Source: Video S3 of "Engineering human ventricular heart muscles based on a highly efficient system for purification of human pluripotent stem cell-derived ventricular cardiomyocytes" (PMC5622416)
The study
The authors use TALEN genome editing to place a selection marker (neomycin resistance or EGFP) directly after the MYL2 gene in human pluripotent stem cells, differentiate the cells into cardiomyocytes, and test whether the marker can be used to select ventricular cardiomyocytes. MYL2 encodes MLC-2v, the ventricular myosin light chain.

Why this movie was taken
It is part of the check on cells after sorting. The cells are cardiomyocytes from the MYL2-EGFP/w line (one edited allele; the text places this movie with the H7 human embryonic stem cell experiments). EGFP-positive cells were sorted by flow cytometry about day 25 of differentiation, then plated on Matrigel in DMEM with 10% serum. Single panel, green fluorescence on a dark background. Green is EGFP driven by the endogenous MYL2 promoter; a P2A sequence separates it from MLC-2v, so it is not designed as a fusion marking the myofilaments. No label, clock or scale bar is visible in the frames shown. Time after sorting, frame interval and scale are not stated; many of the 511 frames are repeats (about 104 distinct).

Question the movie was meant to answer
What is the condition and behaviour of the EGFP-sorted cells in culture after sorting?

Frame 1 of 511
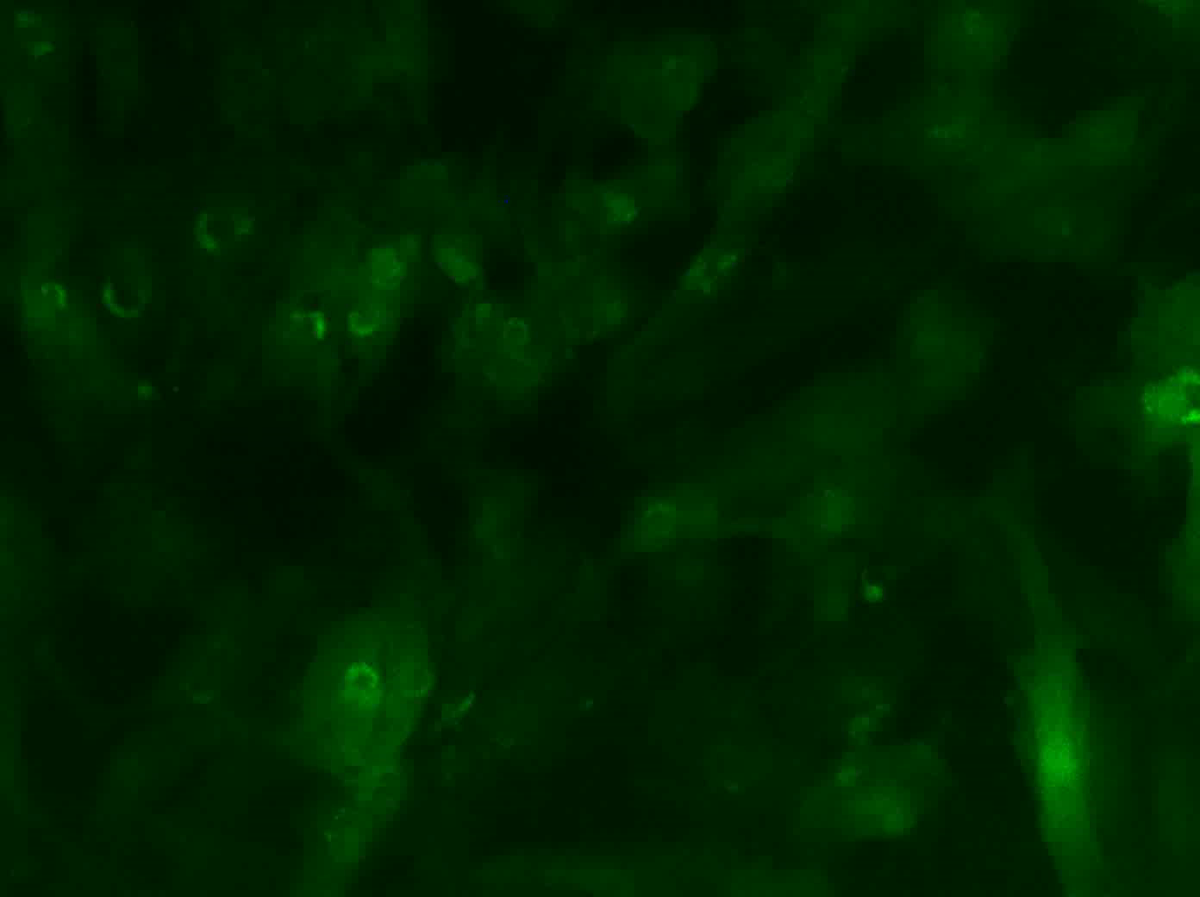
These cells are human stem cell-derived cardiomyocytes, sorted for an active MYL2 gene. MYL2 encodes MLC-2v, the light chain that supports the myosin neck in ventricular sarcomeres. The edited allele produces MLC-2v and EGFP from one transcript; P2A separates them during translation, leaving EGFP free in the cytoplasm. Its brightness therefore reports accumulated MYL2 expression, not calcium or force. In a working cardiomyocite, an action potential admits calcium, the sarcoplasmic reticulum releases more, and troponin lets myosin pull on actin. Immature stem cell-derived cardiomyocytes often fire spontaneously, so the test is whether these cells survived dissociation and sorting with this machinery intact, which would show as rhythmic shortening.

At this moment several cells have attached and spread on the Matrigel: a long, tapered, brightly filled cell and broader, dimmer neighbours carry diffuse signal without visible striations, as expected of free EGFP. The uneven brightness probably reflects different MYL2 activity or EGFP accumulation, although cell thickness and focus also contribute. Small bright rings and crescents lie on or among the spread cells; they could be rounded dying cells, debris or autofluorescent vesicles, so viability may not be uniform. A single frame cannot show whether any cell is beating.

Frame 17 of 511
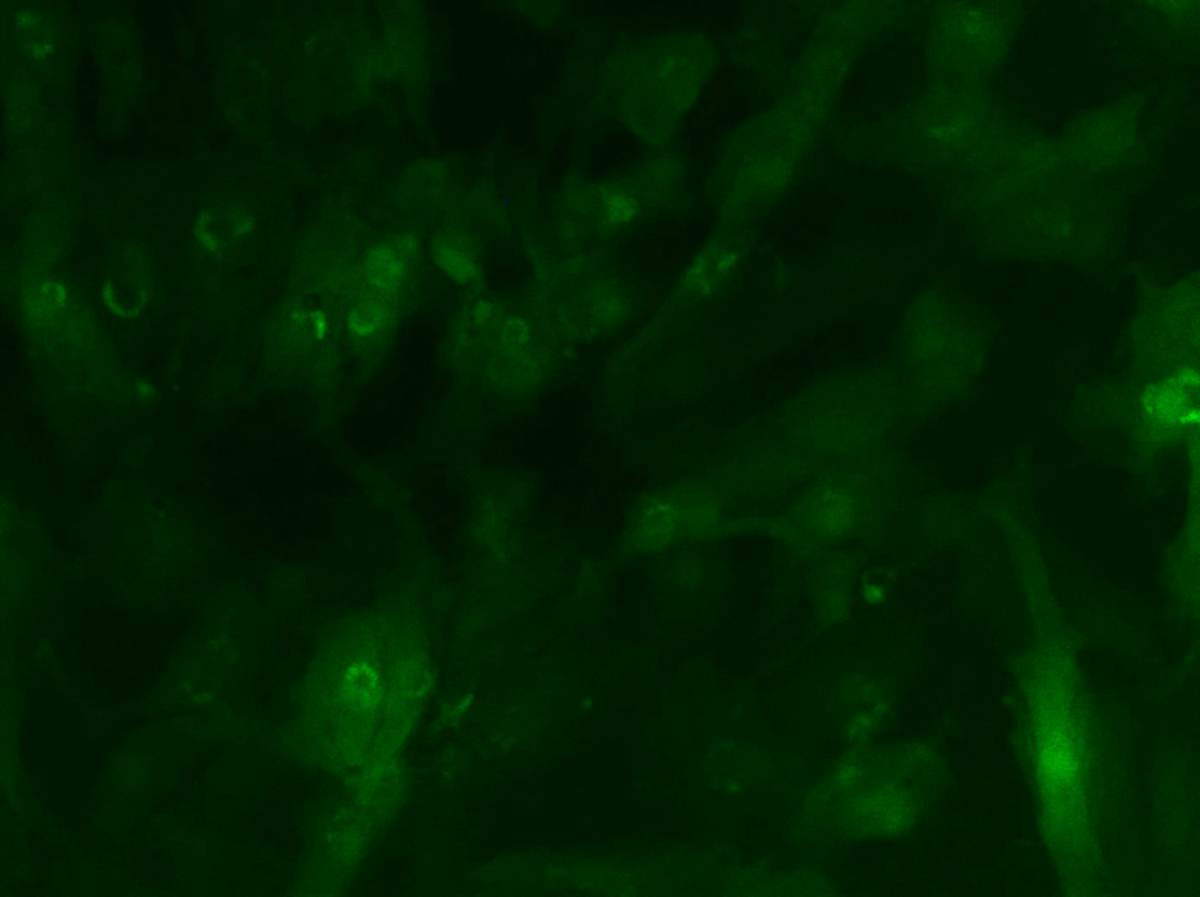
The cardiomyocytes are beginning to move, which is probably the start of a contraction or one caught at low tension. In the crowded group the rings and crescents shift a few hundredths of a ring's width toward the dim cells beyond them, the small ring below the joined neighbours moves the opposite way, and the granular cell at the field edge draws inward while its interior brightens by about 5%. Stage drift would carry everything one way, whereas opposing shifts fit cells pulling on shared contacts or matrix as calcium releases myosin's hold-off by troponin-tropomyosin. The tapered, EGFP-rich cell barely moves. The displacement is small, and without a return it cannot yet be called a beat.

Faint lengthwise streaks now show in the tapered cell, resolved by a cleaner image rather than newly formed. They are probably myofibril bundles or stress fibres that partly exclude free EGFP from the cytoplasm between them; surface folds are another possibility. They are not cross-striations, so they do not demonstrate sarcomeres. Total EGFP holds steady, as expected for a stable protein whose level follows MYL2 expression over hours to days.

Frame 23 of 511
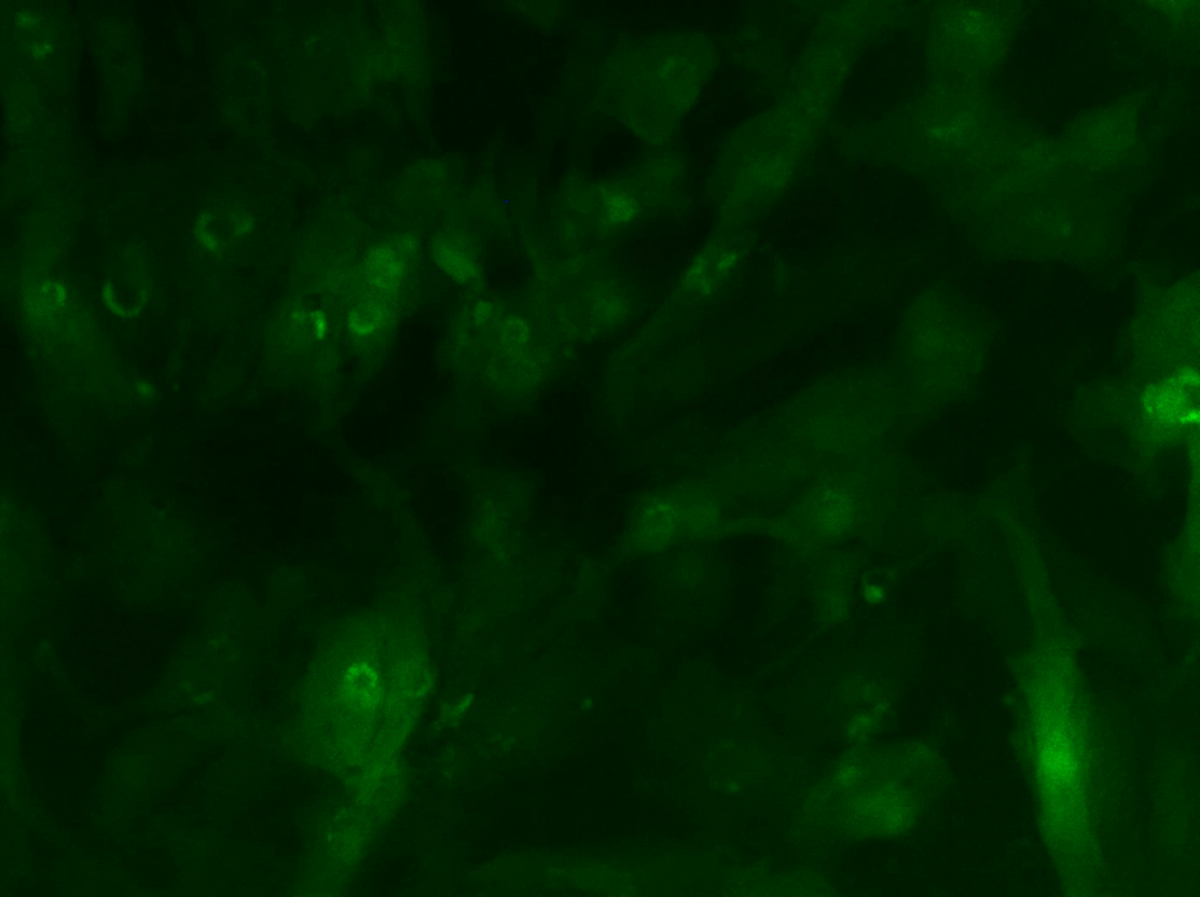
The cardiomyocytes hold the slightly displaced shape they had at frame 17, with no further shortening and no recoil: the rings in the crowded group, the small ring below the joined neighbours and the granular cell all keep their places. This stretch repeats one recorded image, so the stillness says nothing about whether tension is rising, steady or falling, and should not be read as a pause between beats.

The bright rings and crescents had shifted together with the cells around them, which favours material inside or firmly stuck to those cells over loose debris, but does not show whether the cells are dying. EGFP brightness is unchanged, so nothing new is learned about MYL2 activity.

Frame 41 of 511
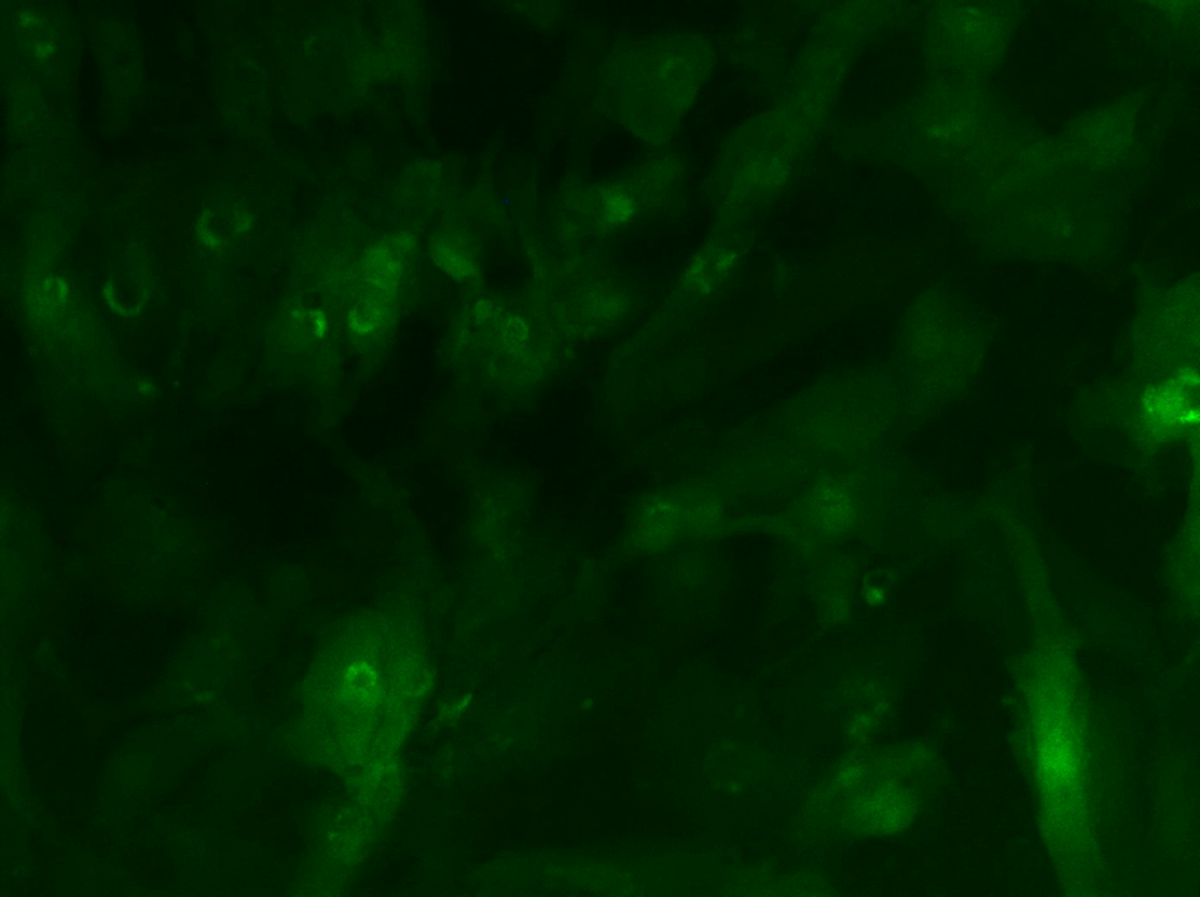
The cardiomyocytes contract: the movement that began at frame 17 grows about threefold and now spans the field. In the crowded group the rings and bright cell body are drawn toward the dim cells beyond them, and spots and cells on the far side of those dim cells move in the opposite direction, so the tissue converges on that area. The largest shifts reach about a tenth of a ring's width. The oval and elongated cells follow the crowded group, while the small ring below the joined neighbours goes the other way. Convergence from several sides fits myosin shortening some cells and tugging on others through contacts or matrix; drift or defocus does not.

The granular cell's bright clump draws inward and its interior brightens by about 15%, while background and most other cells stay nearly constant. Reporter protein cannot accumulate and vanish with a beat, so the cell has probably thickened as it shortened, though a focus change within this one cell could add to it.

The body of the tapered, EGFP-rich cell shifts slightly, but its long thin end does not and its length hardly changes, so it may be passively pulled. Whether this is a full beat depends on recoil.

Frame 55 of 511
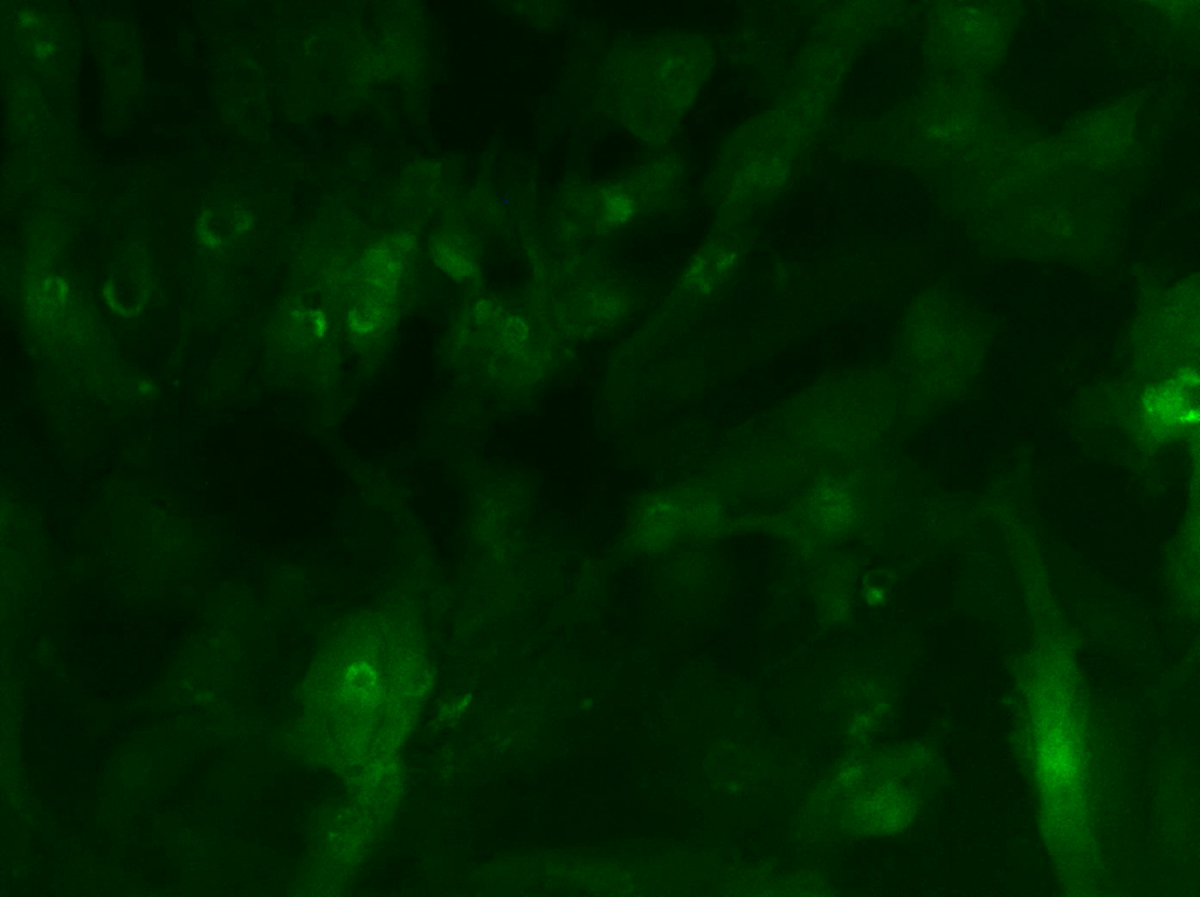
The cardiomyocytes stay in the contracted shape reached at frame 41. The rings in the crowded group, the oval cell, the granular cell's inward clump and the small ring below the joined neighbours all keep their displaced positions. Relaxation would need calcium to be pumped back into the sarcoplasmic reticulum so that the pulled cells recoil, and that has not been recorded yet. The stretch repeats a single recorded image, so this is not a measured plateau of force, and it is not evidence against a beat.

The slight sharpening of fine texture comes with image refresh and involves no movement. The cells stay attached and spread, with no new rounding or blebbing and no loss of EGFP.

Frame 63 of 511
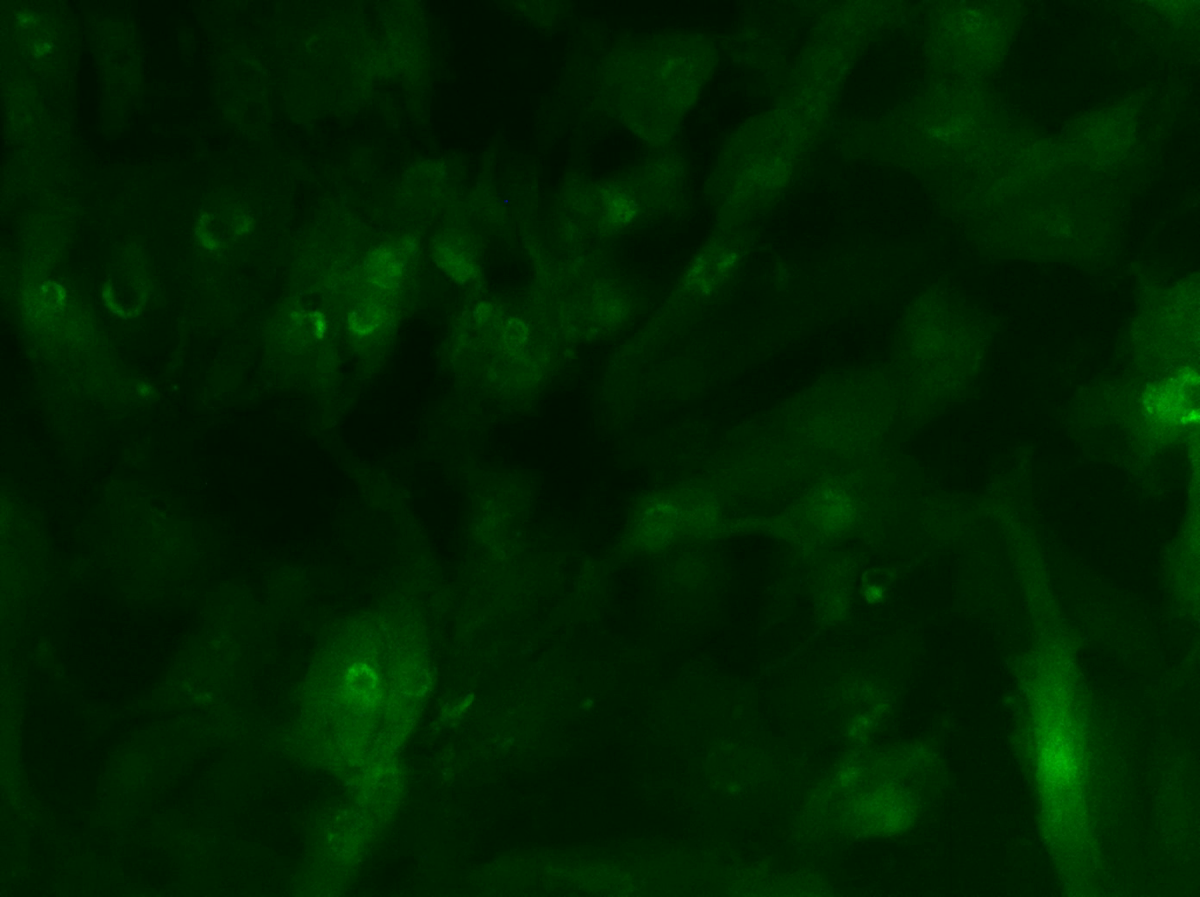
The cardiomyocytes relax. The rings and bright body of the crowded group, the oval cell and the granular cell recoil toward their original places, recovering most of the displacement, and the granular cell's interior dims back almost to its starting level. Shift, larger shift and return make this a contraction-relaxation cycle: myosin pulled while calcium was high, and elastic recoil of cells and matrix restored the shape as calcium was pumped away. The displaced shape occupied only part of the record and led back to the starting shape, so it was the contracted phase.

Recovery is uneven. The crowded group and granular cell have nearly finished, while the small ring below the joined neighbours and the body of the tapered cell still keep about a third of their displacement, which could reflect later activation or slower passive recoil. One cycle does not show rhythm. The dimming of the granular cell reverses its earlier brightening and is a shape effect, not a change in MYL2 output.

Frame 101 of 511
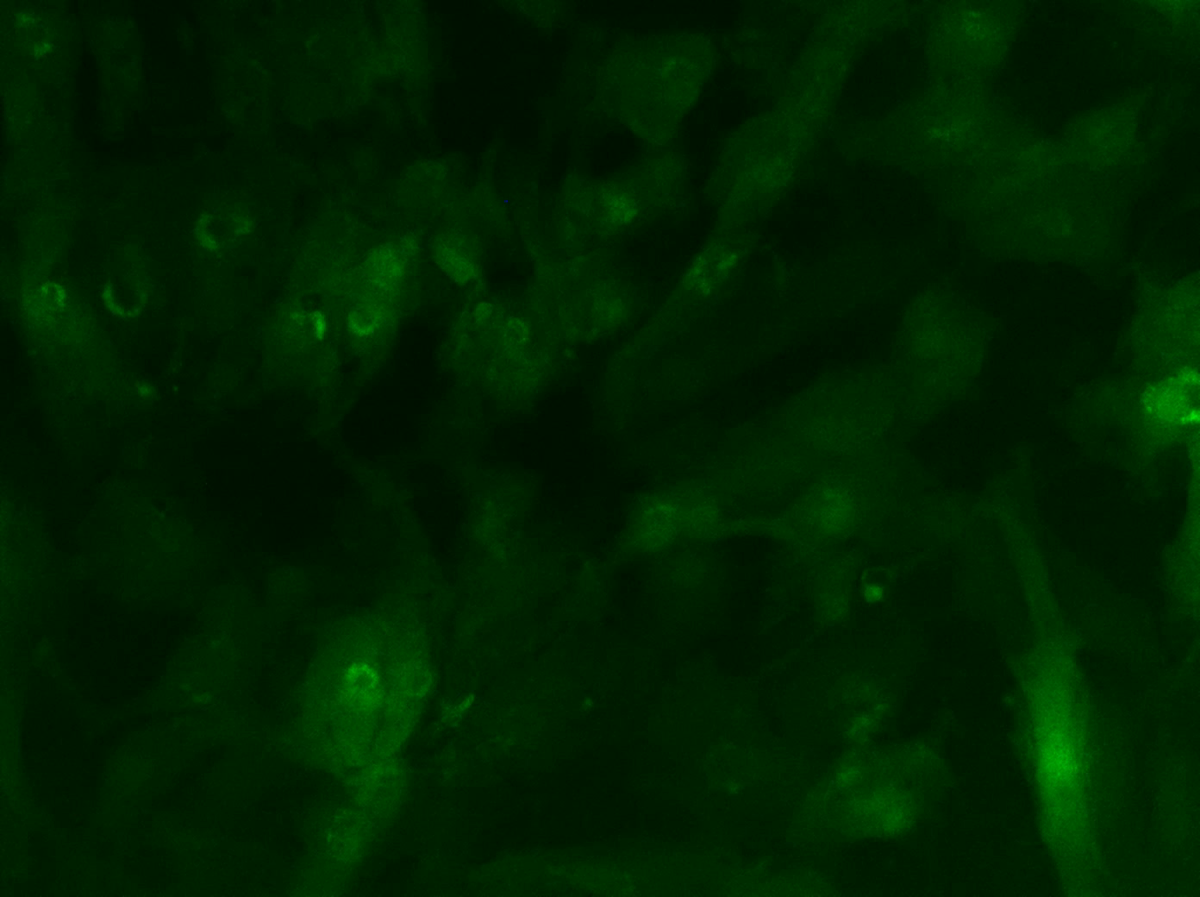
The cardiomyocytes finish relaxing. Between frames 63 and 101 the crowded group, the oval cell and the tapered cell return to within measurement error of the shape they had at the start, and only the small ring below the joined neighbours lags slightly. A return to the same shape means the cells pulled elastically on firm anchors and did not migrate or detach, and that calcium removal kept up with this beat.

The granular cell cut off by the field edge has settled back and lost its extra brightness. It has bright clumps around a dark hollow. Free EGFP is small enough to enter nuclei, so the hollow is more likely a vacuole or a gap than the nucleus. The clumps could be autofluorescent vesicles or aggregated protein, perhaps reflecting stress after sorting, but nothing here shows the cell deteriorating. The other cells remain spread and EGFP-filled, consistent with intact membranes.

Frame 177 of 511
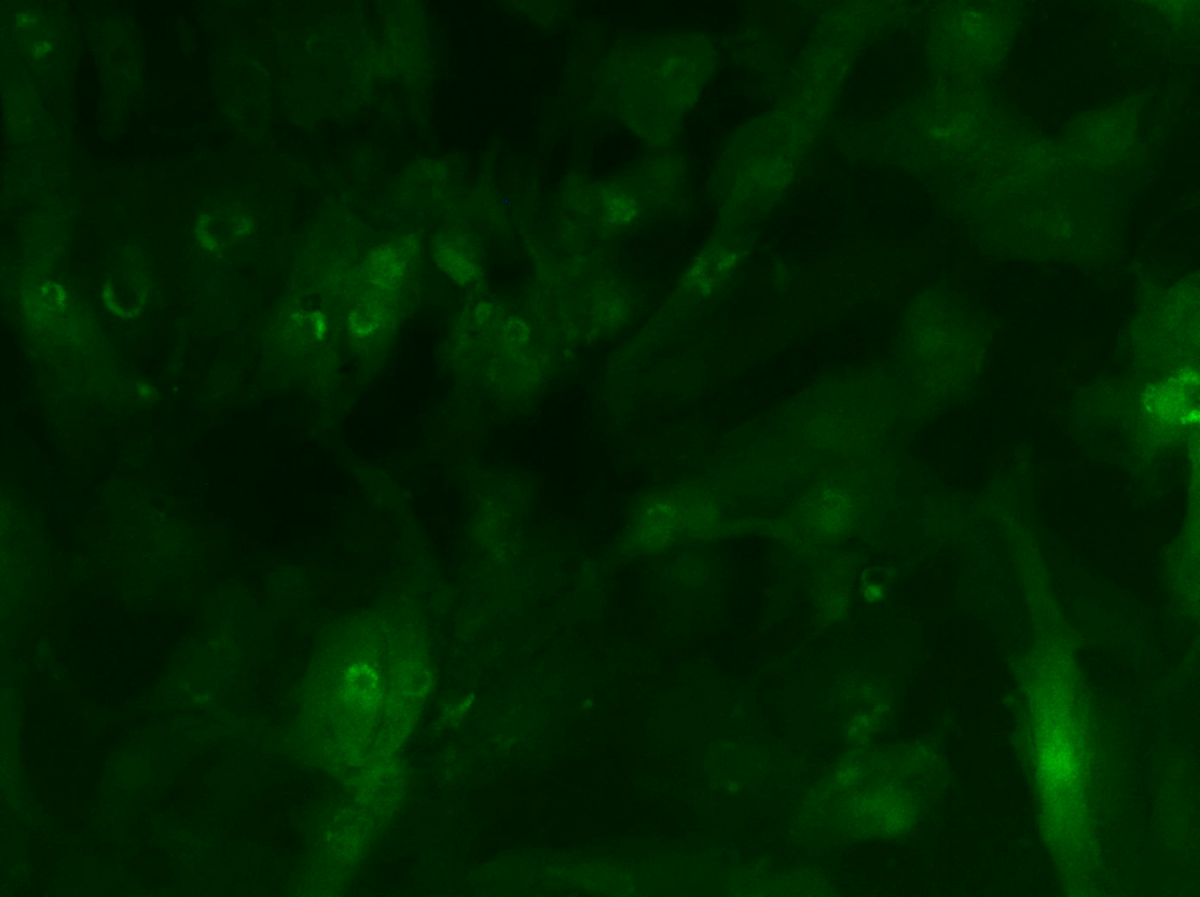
The cardiomyocytes rest between beats. In the four new recorded images of this interval the crowded group, the oval cell, the granular cell and the tapered cell all keep the relaxed shape. The rest already outlasts the contraction before it, as expected of slowly beating stem cell-derived cells: single human iPSC-derived cardiomyocytes at 12 to 43 beats per minute also spent most of each cycle relaxed [PMC3984432]. In such a pause calcium is low, troponin-tropomyosin keeps myosin off actin, and any spontaneous pacemaking would be bringing the membrane toward its next threshold. Neither calcium nor voltage is seen here.

The oval cell's lengthwise folds and marginal ring look sharper without any cell moving, so this is image quality rather than tension. The cells remain attached, spread and filled with EGFP, with no new blebbing or sudden loss of signal.

